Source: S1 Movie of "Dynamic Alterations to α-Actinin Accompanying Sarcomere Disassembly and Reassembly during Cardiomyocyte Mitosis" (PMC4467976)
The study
The authors culture ventricular heart muscle cells from 1- to 2-day-old Sprague-Dawley rats and examine the sarcomere proteins α-actinin and titin at different stages of the cell cycle, using staining of fixed cells, live imaging and biochemistry.

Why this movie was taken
Most of the imaging is of fixed cells; this movie follows one living cell, described as in early prophase. A lentiviral vector made the cells express α-actinin, a protein of the sarcomere Z-disks, with a C-terminal HaloTag. About 48 h later, TMRDirect ligand was added to label the tagged α-actinin (red) and Vybrant DyeCycle Violet to label DNA (blue). Single panel, spinning disc confocal, 60x oil objective not confirmed for this movie, 37°C, 5% CO2, one image per minute. The caption says 1 h of recording, played twice; the printed clock starts at 0 and reads about 19 min in the last usable frame. No scale bar. Long laser exposure killed cells, so only short phases could be followed.

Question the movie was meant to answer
How do the distribution and brightness of α-actinin, and the appearance of the DNA, behave over time in a living cell at the start of mitosis?

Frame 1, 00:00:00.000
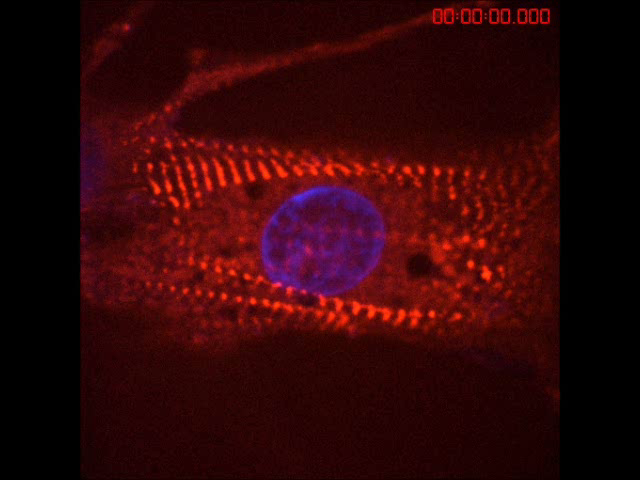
This is a newborn rat ventricular cardiomyocyte, a muscle cell that can still enter mitosis while packed with contractile machinery. Its myofibrils are chains of sarcomeres. At each sarcomere boundary, the Z-disk, α-actinin crosslinks actin filaments from the two neighbouring sarcomeres, and titin is anchored there too. Division poses a conflict, because a stiff, ordered array must make room for a spindle and a cleavage furrow. In other studies, dividing cardiomyocytes take their myofibrils apart, Z-disks included, in mitosis. The movie asks how tagged α-actinin and DNA behave as that process begins.

For now the cell is still structurally a muscle cell. Tagged α-actinin sits in regularly spaced Z-disks along both flanks of the nucleus, aligned into broad bands in one bundle and forming single rows of dots in thinner myofibrils. Toward one end of the cell the pattern breaks into scattered spots, which could be early disassembly, immature Z-bodies or fibrils leaving the focal plane. A diffuse cytoplasmic signal suggests a soluble pool, perhaps enlarged by overexpression. The nucleus is smooth and oval, with DNA concentrated at its rim and patchy inside. No separate chromosomes are visible, so this fits early prophase at most, and the frame alone cannot prove it.

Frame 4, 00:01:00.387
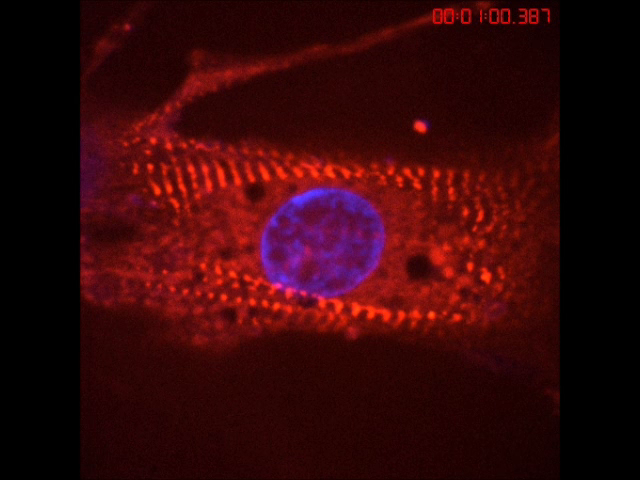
The cardiomyocyte keeps its contractile architecture through this first minute. The Z-disks along both flanks of the nucleus hold their positions and spacing, so the main myofibrils are neither coming apart nor visibly shortening. Single images a minute apart would, however, miss a beat between them.

The changes are subtler. A faint row of α-actinin dots that crossed the nucleus, probably a thin myofibril just above or below it, has gone, and some spots in the less ordered end have blurred, which a small focus shift toward the middle of the nucleus would explain. The soluble α-actinin signal and the DNA signal also rise together, each by roughly a third. Release of α-actinin from Z-disks would not brighten the DNA, so ligand and dye still binding inside the cell, or a change in detection, is the simpler cause.

Within the nucleus, DNA clumps and gaps are easier to see because the whole nucleus is brighter. Their arrangement and relative contrast do not change, so nothing here shows condensation; the outline remains smooth and no chromosome threads are resolved.

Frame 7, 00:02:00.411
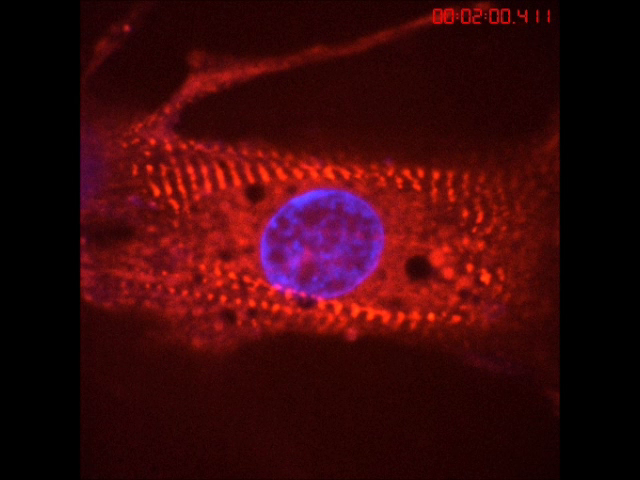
The cardiomyocyte still holds its sarcomeres together two minutes in. The same Z-disks sit beside the nucleus at the same spacing, and even the irregular α-actinin clusters toward the cell's end keep their places, so they look like stable structures rather than fragments dispersing at this pace.

The soluble α-actinin signal rises by nearly a fifth and the DNA signal by more, but the broad Z-disk banding keeps its strength and the long process outside the cell is as bright as before. Ligand and dye still reaching their targets, or a change in detection, therefore explain the rise better than focus drift or release of α-actinin, though slow exchange would be invisible here.

The nuclear envelope is probably still a working barrier. The nucleus contains less α-actinin signal than the surrounding cytoplasm, with a sharp boundary, and a tagged protein this large should not diffuse through nuclear pores. Inside, the DNA clumps brighten with the rest of the nucleus and keep their arrangement around the DNA-poor gaps, some perhaps nucleoli. Their contrast does not increase, so the frames give no sign of condensation, and no chromosome threads are resolved.

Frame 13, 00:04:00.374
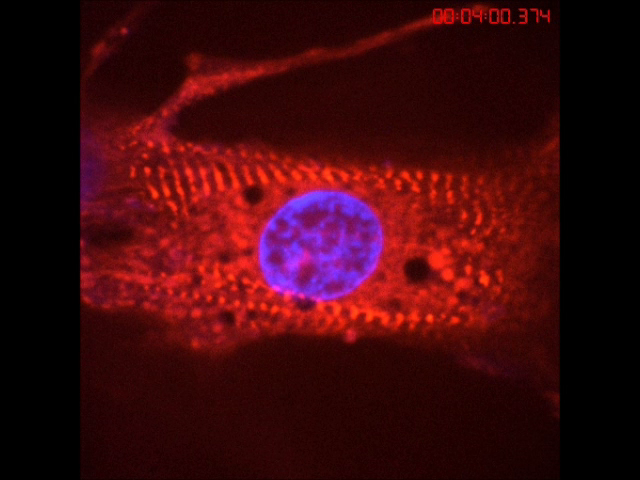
The cardiomyocyte keeps its sarcomeres in register, but the balance between Z-disk and soluble α-actinin may be starting to shift. The cytoplasm around the nucleus brightens again while the Z-disks do not, so they stand out less, most clearly in the thin myofibrils beside the nucleus. If α-actinin is leaving, it is being shed from Z-disks that stay in place, without the fibrils breaking or collapsing. However, the brightest Z-disks are already near the display's ceiling and could not brighten much further, and ligand still binding the soluble tagged protein would raise the cytoplasm in the same way.

The DNA signal rises by about a third, more in the first of these two minutes than in the last. The chromatin patches and gaps keep both their arrangement and, at most, their earlier contrast, so continued dye uptake explains the change better than early-prophase condensation. No separate chromosomes are resolved. The nuclear outline stays smooth and still holds back most α-actinin, so the envelope appears intact.

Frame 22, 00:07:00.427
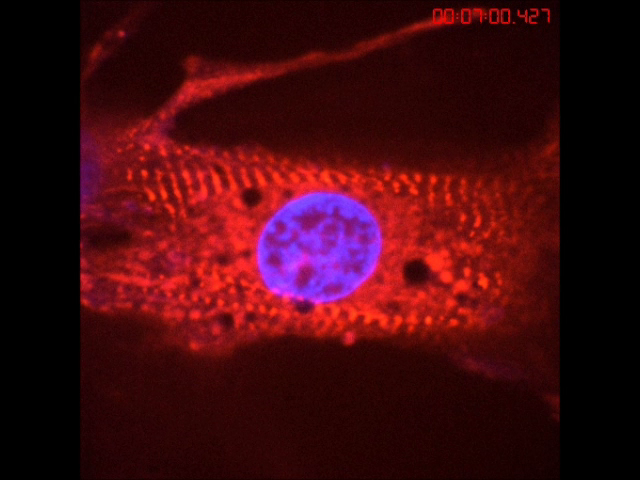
The cardiomyocyte still holds its myofibrils in register, but its Z-disks are losing contrast against the soluble α-actinin pool. The bands along the upper flank of the nucleus keep their spacing yet look thinner and fainter, and the dots along the opposite flank blend more into a brightening cytoplasm. Gradual unloading of α-actinin from Z-disks that remain in place would do this. Bleaching alone would not raise the cytoplasm, but continued ligand binding could, and the long process outside the cell dims by a comparable amount, which points to slow focus drift as well.

The nucleus shows no progress toward separate chromosomes. Its DNA signal rises steadily and seems to fill in between the clumps, leaving fewer, smoother-edged gaps, some perhaps nucleoli. About a fifth of the nuclear interior now sits at the display's ceiling, so the filling-in is largely brightness and says little either for or against condensation. The gaps keep their places, as dye uptake would predict. The smooth, unchanged nuclear outline still suggests an intact envelope.

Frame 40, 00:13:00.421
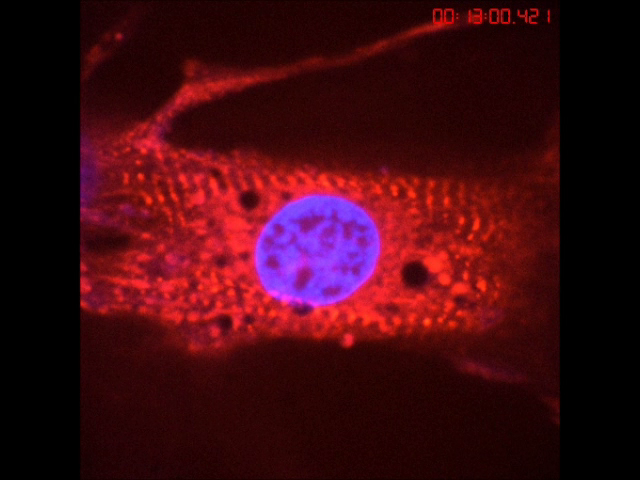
The cardiomyocyte's broadest Z-disks are losing definition, but the loss may not belong to the cell alone. Along the upper flank, on the side toward the less ordered end, the banding weakens by about a third and the bands shrink toward short, faint segments, with the largest single step in the last minute. Z-disks toward the opposite end stay distinct and lose very little. The surviving bands keep the same spacing, so the sarcomeres are not collapsing or shortening. Local unloading of α-actinin from a scaffold that other proteins, perhaps titin among them, still hold in place would fit this uneven pattern. However, the long process outside the cell, beyond the same flank, also dims by about a third and weakens again in the last minute. A section drifting away from structures at that depth therefore explains at least part of the loss, even though the nucleus stays sharp. The soluble α-actinin signal has levelled off, so it gives no added sign of release.

The chromatin does not visibly advance. DNA brightens slightly until over a third of the nuclear interior reaches the display's ceiling, which would hide fine threads, but the same gaps persist inside a smooth outline that still holds back α-actinin.

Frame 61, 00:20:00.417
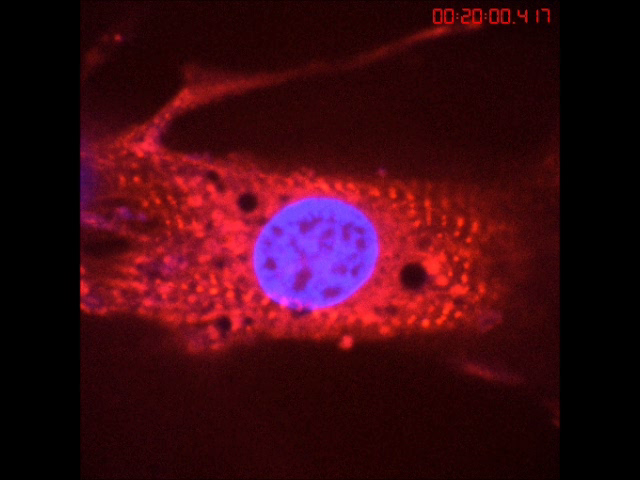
The cardiomyocyte's Z-disk pattern fades slowly for six minutes and then drops suddenly, and the two phases probably have different causes. From 13 to 19 minutes the banding along the upper flank beside the less ordered end weakens by about a fifth, and Z-disks toward the opposite end weaken nearly as much while holding register. α-Actinin could be leaving piecemeal from Z-disks whose spacing does not change, but the long process outside the cell dims as well, so depth may contribute.

The larger loss comes within the final minute, when many bands beside the less ordered end give way to faint spots. It strikes both ends and both flanks of the nucleus together, and the long process outside the cell dims by about a fifth at the same moment. A change that includes a separate structure is far more likely to be a focus step than Z-disks unloading everywhere at once.

The chromatin keeps the same DNA-poor gaps within a smooth nuclear outline that still holds back α-actinin. No chromosomes are resolved, although half the nucleus is now too bright to show fine threads, so mitosis has not visibly advanced.

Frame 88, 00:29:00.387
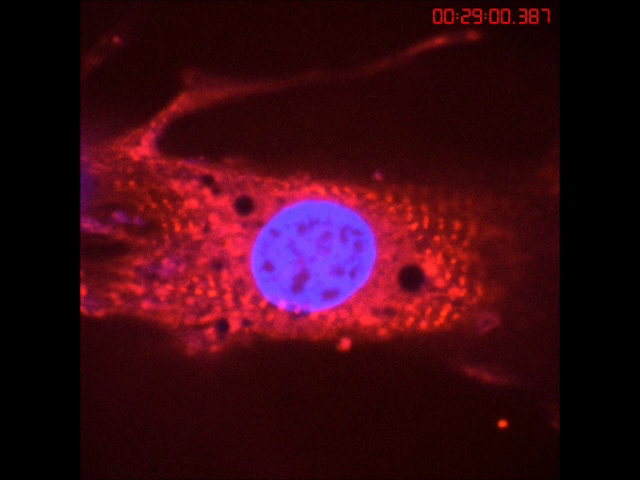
The cardiomyocyte shows no further loss of Z-disks at its less ordered end over these nine minutes, where the banding is already too weak to follow and the small clusters keep their places. Toward the better-ordered end, α-actinin stays in short bars and dots at the same spacing, but that pattern fades by about a third. Along the upper flank beside the nucleus, the remaining dots fade slightly, while the missing bands do not return. The long process outside the cell dims by a similar third, so a section still drifting through the cell is as good an explanation as unloading. The soluble α-actinin signal falls slightly instead of rising, which gives no support to release, although exchange with that pool would not show here.

The DNA-poor gaps in the nucleus shrink and lose contrast without moving. Nucleoli dispersing in prophase could contribute, but two thirds of the nuclear interior is now at the display's ceiling, so rising dye signal alone would shrink the gaps and could also hide chromosome threads. The smooth nuclear outline suggests the envelope is still intact, so the cell shows no visible advance through mitosis.

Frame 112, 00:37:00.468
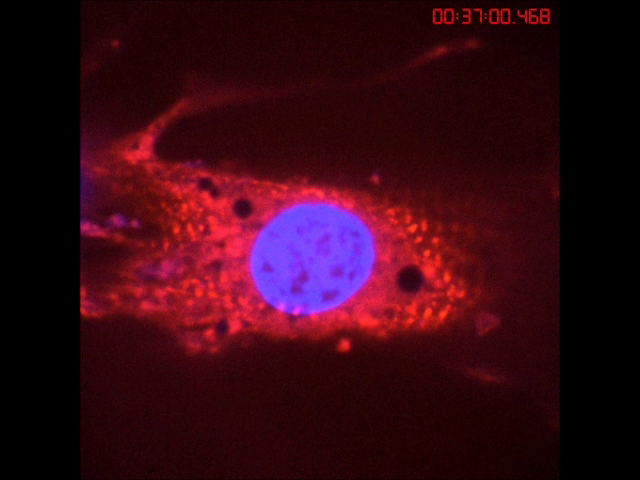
The cardiomyocyte probably keeps most of its remaining sarcomeres, although its better-ordered end appears to lose the outermost Z-disks. These rows sharpen at 31 minutes, beyond their clarity at 29, then dim by 34, partly return at 35 and are faint again by 37. Z-disks are unlikely to unload and refill α-actinin that fast. More likely the thin, tapering end moves in and out of the optical section, since the neighbouring processes brighten and dim at the same times and other α-actinin clusters appear at the less ordered end. The nucleus and the vacuole-like body beside it barely move, which argues against a strong contraction.

Nearer the nucleus, α-actinin remains in bright spots that still form short rows, but less aligned than the earlier bands. Slow fragmentation could underlie this, or a different level of the myofibrils.

The DNA-poor gaps fade slightly further inside a smooth nuclear outline. With three quarters of the nuclear interior at the display's ceiling, missing chromosome threads mean little, but nothing shows that mitosis has advanced.

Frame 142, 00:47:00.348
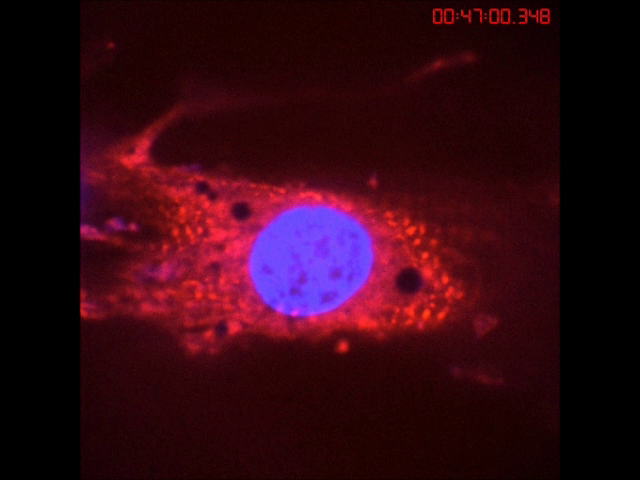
The cardiomyocyte has settled into a nearly static state, with α-actinin retained in compact spots rather than continuing to disperse. The clusters at both ends keep their neighbours over these ten minutes, and those beyond the vacuole-like body still form short, loose rows. That weakens my suggestion of ongoing slow fragmentation: these are probably Z-disk remnants or Z-bodies still anchored to actin. A row of dots along the upper edge becomes clearer while the outermost rows and neighbouring processes fade, which fits a small focus shift better than new assembly.

The soluble α-actinin signal continues the slow decline it has shown since about 20 minutes, giving no sign of further release, though bleaching could hide a small amount.

In the nucleus, the DNA-poor gaps shrink and fade in place, and one elongated gap now looks like two. About four fifths of the nuclear interior is at the display's ceiling, so these changes can come from brightness alone and missing threads cannot rule out condensation. The smooth outline does suggest that the envelope has not broken down. The cell may be stalled, perhaps by light or by the DNA dye, since a different live DNA dye can hold cultured cells in G2 (PMC5962532), or it may never have entered prophase.

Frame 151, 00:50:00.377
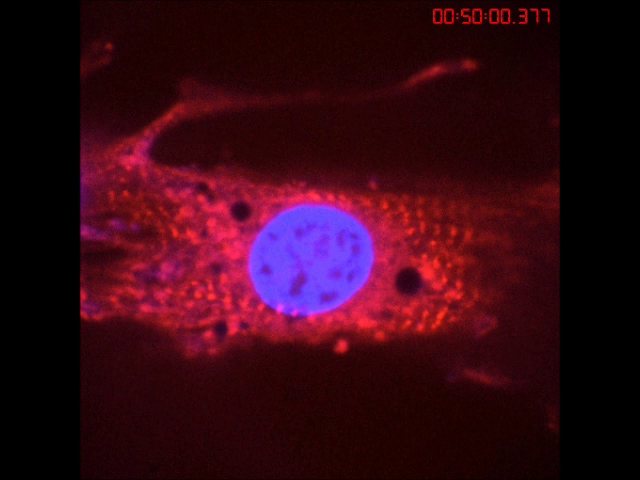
The cardiomyocyte has kept more of its sarcomere array than recent frames implied, at least at one end. Almost nothing changes until 49 minutes. Then, within one minute, α-actinin appears in parallel, evenly spaced rows of Z-disks at the better-ordered end, including along the upper flank and past the vacuole-like body. Muscle cells probably could not rebuild registered sarcomeres that fast. Neighbouring processes brighten at the same moment, while the nucleus and vacuole-like body stay put, so the optical section has most likely moved to a level where the myofibrils are intact. The rows return to about their strength at 29 minutes, roughly a third of what they had in the first minutes, and the broad bands at the opposite end hardly come back. Depth therefore accounts for the fading since 29 minutes at this end, but this frame does not show whether the earlier loss was depth or α-actinin leaving Z-disks.

In the nucleus, the DNA-poor gaps become larger and sharper again, and the gap that seemed to split is once more elongated. Their earlier fading is therefore weak evidence for nucleoli dispersing. No chromosome threads are resolved, and the smooth nucleus still holds back α-actinin, so prophase remains unproven.

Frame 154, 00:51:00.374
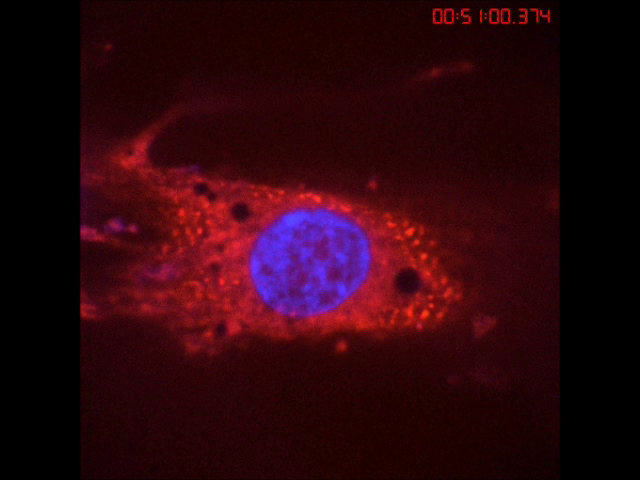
The cardiomyocyte probably has not dismantled its Z-disks in this single minute, even though the registered rows of α-actinin give way to compact, loosely aligned spots. The outermost rows disappear and the neighbouring processes dim together, while the vacuole-like body stays put. That is the reverse of the change at 49 minutes, so the optical section has most likely left the level of the intact myofibrils, probably moving higher in the cell. The spots may be Z-disks of less ordered fibrils at this depth.

The chromatin now shows distinct clumps and thick strands between broad DNA-poor spaces. This could be prophase condensation, but the DNA dye signal also falls by nearly half in the cytoplasm and the α-actinin signal drops too, so lower detection and a new focal level have probably unmasked texture that was already there; a minute ago most of the nucleus was too bright to show it. No separate chromosomes are resolved, and the nucleus keeps a sharp boundary against α-actinin, so its envelope still appears intact.

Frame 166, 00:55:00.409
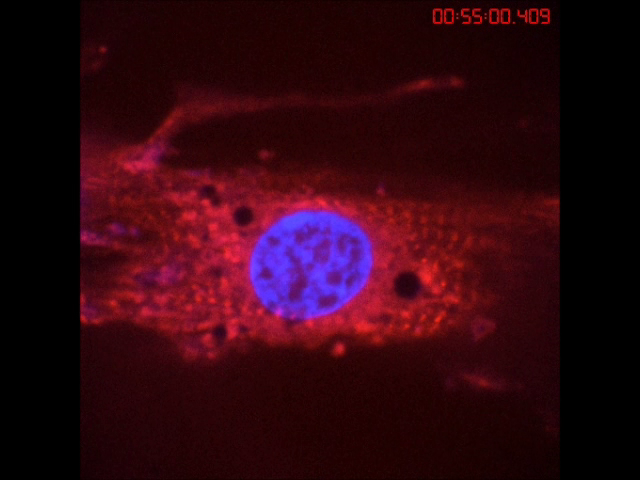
The cardiomyocyte still has an ordered sarcomere array after 55 minutes, which argues against wholesale Z-disk disassembly. At the better-ordered end, faint outer rows of α-actinin return from 52 minutes. They become clearest in the last minute, as fine, evenly spaced dots running past the vacuole-like body, while the larger α-actinin spots fade at both ends. Neighbouring processes brighten too, so the optical section has probably moved back toward the intact myofibrils rather than the cell rebuilding them. Ordered myofibrils and coarser α-actinin spots therefore probably coexist at different depths, and some local unloading remains possible.

The separate DNA clumps seen at 51 minutes merge within a minute into a continuous chromatin network around sharp-edged gaps. The DNA signal barely rises in that minute, and condensed chromosomes are unlikely to relax that fast, so a change of depth explains this better than a reversal of condensation. The signal then climbs steadily to 55 minutes while the gaps keep their places. No separate chromosomes appear and the smooth nucleus still holds back α-actinin, so mitosis has not visibly advanced.

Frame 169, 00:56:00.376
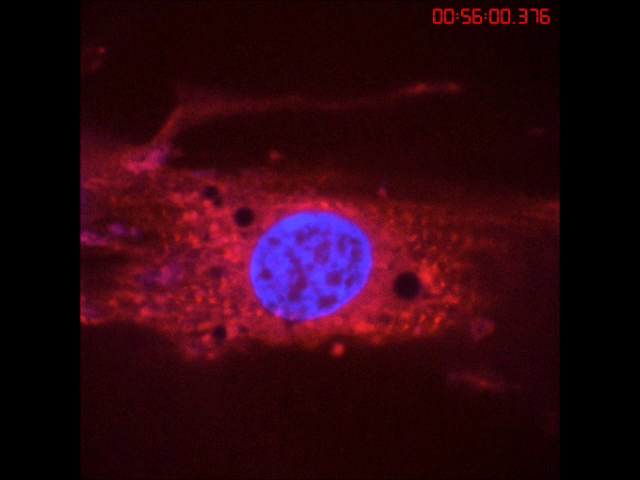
The cardiomyocyte is essentially unchanged over this minute, and its sarcomeres stay in place. Past the vacuole-like body, the fine outer rows of α-actinin dots dim and become harder to follow, while the brighter short rows near the lower edge keep their positions and spacing. Neighbouring processes dim slightly as well, so this looks like another small shift of the optical section away from the ordered myofibrils, not Z-disks unloading α-actinin. The clusters in the less ordered end also keep their neighbours, which supports their being anchored structures rather than freely drifting fragments.

The thin process beside the cell swings slightly toward it and a small body outside moves along its flank, but the cell does not shorten or round up with them.

The chromatin keeps the same network and DNA-poor gaps, and the smooth nucleus still holds back α-actinin. The cell therefore gives no sign of entering a later stage of mitosis.

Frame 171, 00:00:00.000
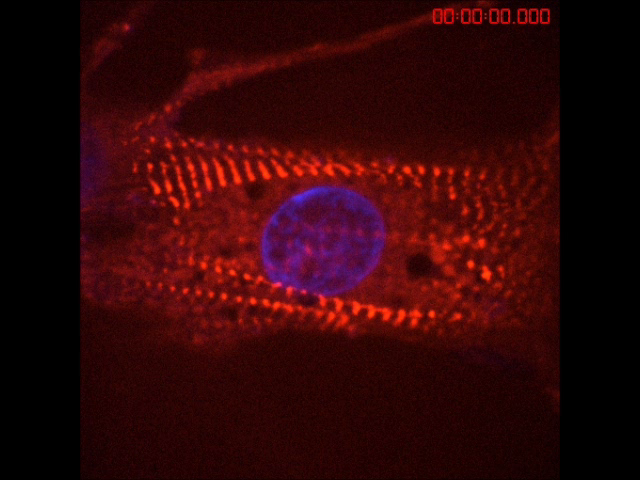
The cardiomyocyte has not rebuilt its sarcomeres: the recording has restarted at its first minute, so this is a direct comparison of its early and late states. At the start, tagged α-actinin is concentrated in broad, registered Z-disks along both flanks of the nucleus, with a weak soluble pool. At 56 minutes it lies mostly in a brighter diffuse pool and small clusters, with short rows surviving near the vacuole-like body. The end that now looks less ordered is the one that began with the broadest Z-disks, so it changed most.

Local unloading of α-actinin would fit, but the cell's late profile is also narrower and shorter around a nucleus of similar size. That suggests a higher optical section, partial retraction, or both, and the ordered rows seen at 50 minutes rule out complete disassembly.

The DNA goes from faint to bright, but its clumps do not stand out more from the gaps than they did at the start, even at 51 and 52 minutes when little of the nucleus was too bright to read. Dye uptake and focus can therefore explain the change without condensation. No separate chromosomes or envelope breakdown appear, so progress through mitosis remains unproven.

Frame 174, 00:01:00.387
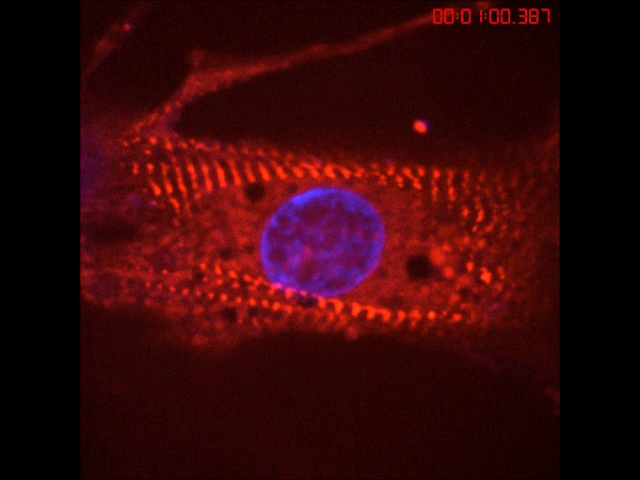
The cardiomyocyte is replaying its first minute, so this is not new behaviour, but the later frames sharpen what it means. Its registered Z-disks keep their spacing along both flanks of the nucleus. α-Actinin dots vanish from across the nucleus and dim just beyond it, while bands along the upper flank toward the same end lengthen slightly. Loss and gain within one minute fit a shifted optical section better than α-actinin unloading.

The vacuole-like bodies sharpen at the same time, so the section has probably moved away from thin myofibrils near a cell surface into the perinuclear cytoplasm, where soluble α-actinin would look brighter. The first image is therefore a less reliable baseline than my last note assumed, and part of the early-to-late difference may be depth. The DNA also brightens by about a third, yet its clumps and gaps keep the same pattern and contrast, which points to dye uptake or detection rather than condensation. The smooth nucleus still holds back α-actinin, and no chromosomes are resolved.

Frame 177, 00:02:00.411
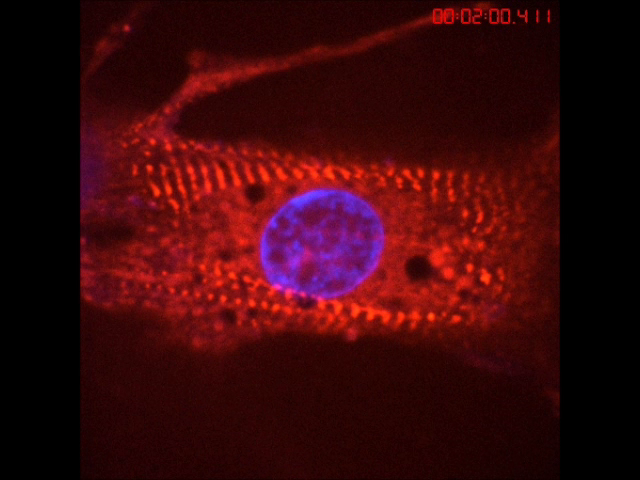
The cardiomyocyte, in replay, again keeps its sarcomeres in register from one to two minutes, so this interval gives no sign of disassembly. Z-disks along both flanks of the nucleus retain their spacing and shape, as do the dots that run against its lower edge, while the diffuse α-actinin signal rises around them. Release from Z-disks is not needed to explain that rise. The vacuole-like bodies and fine Z-disk bars look equally sharp in both images, and the long process outside the cell is equally bright, so focus drift explains little here. Ligand still binding soluble tagged α-actinin, or a change in detection, would fit better.

The DNA brightens throughout the nucleus, making the clumps and strands easier to see, but they keep their arrangement around the same gaps. Dye uptake probably accounts for much of this. Chromatin texture was thus present from the start, so clumping seen later is poor evidence of new condensation. The smooth nucleus still holds back α-actinin, and early prophase remains unproven.

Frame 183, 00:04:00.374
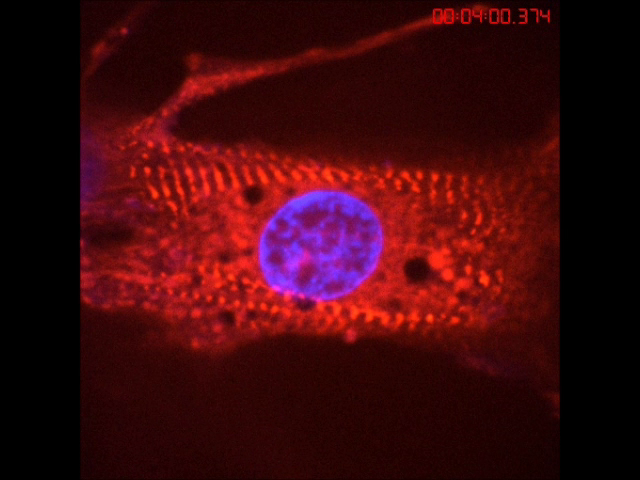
The cardiomyocyte keeps its myofibrils assembled through this replayed interval, while its soluble α-actinin signal rises faster than the signal in its Z-disks. The bands along the upper flank and the dots beneath the nucleus hold their spacing, with only slight blurring of the finest dots by four minutes. The Z-disk peaks hold steady near the display's ceiling, so their banding loses only about a tenth of its strength as the cytoplasm fills in around it. That gives little support to unloading; ligand still reaching soluble tagged protein, or a detection change, is likelier.

The nucleus still holds back most α-actinin, but a small patch over its lower part stays in place and brightens with the cytoplasm. This is probably cytoplasm in a fold of the envelope, or lying above or below it, rather than a leak, which should spread through the nucleus.

The DNA brightens more from two to three minutes than from three to four, and its clumps and gaps keep their arrangement, so dye uptake could suffice and condensation remains unproven.

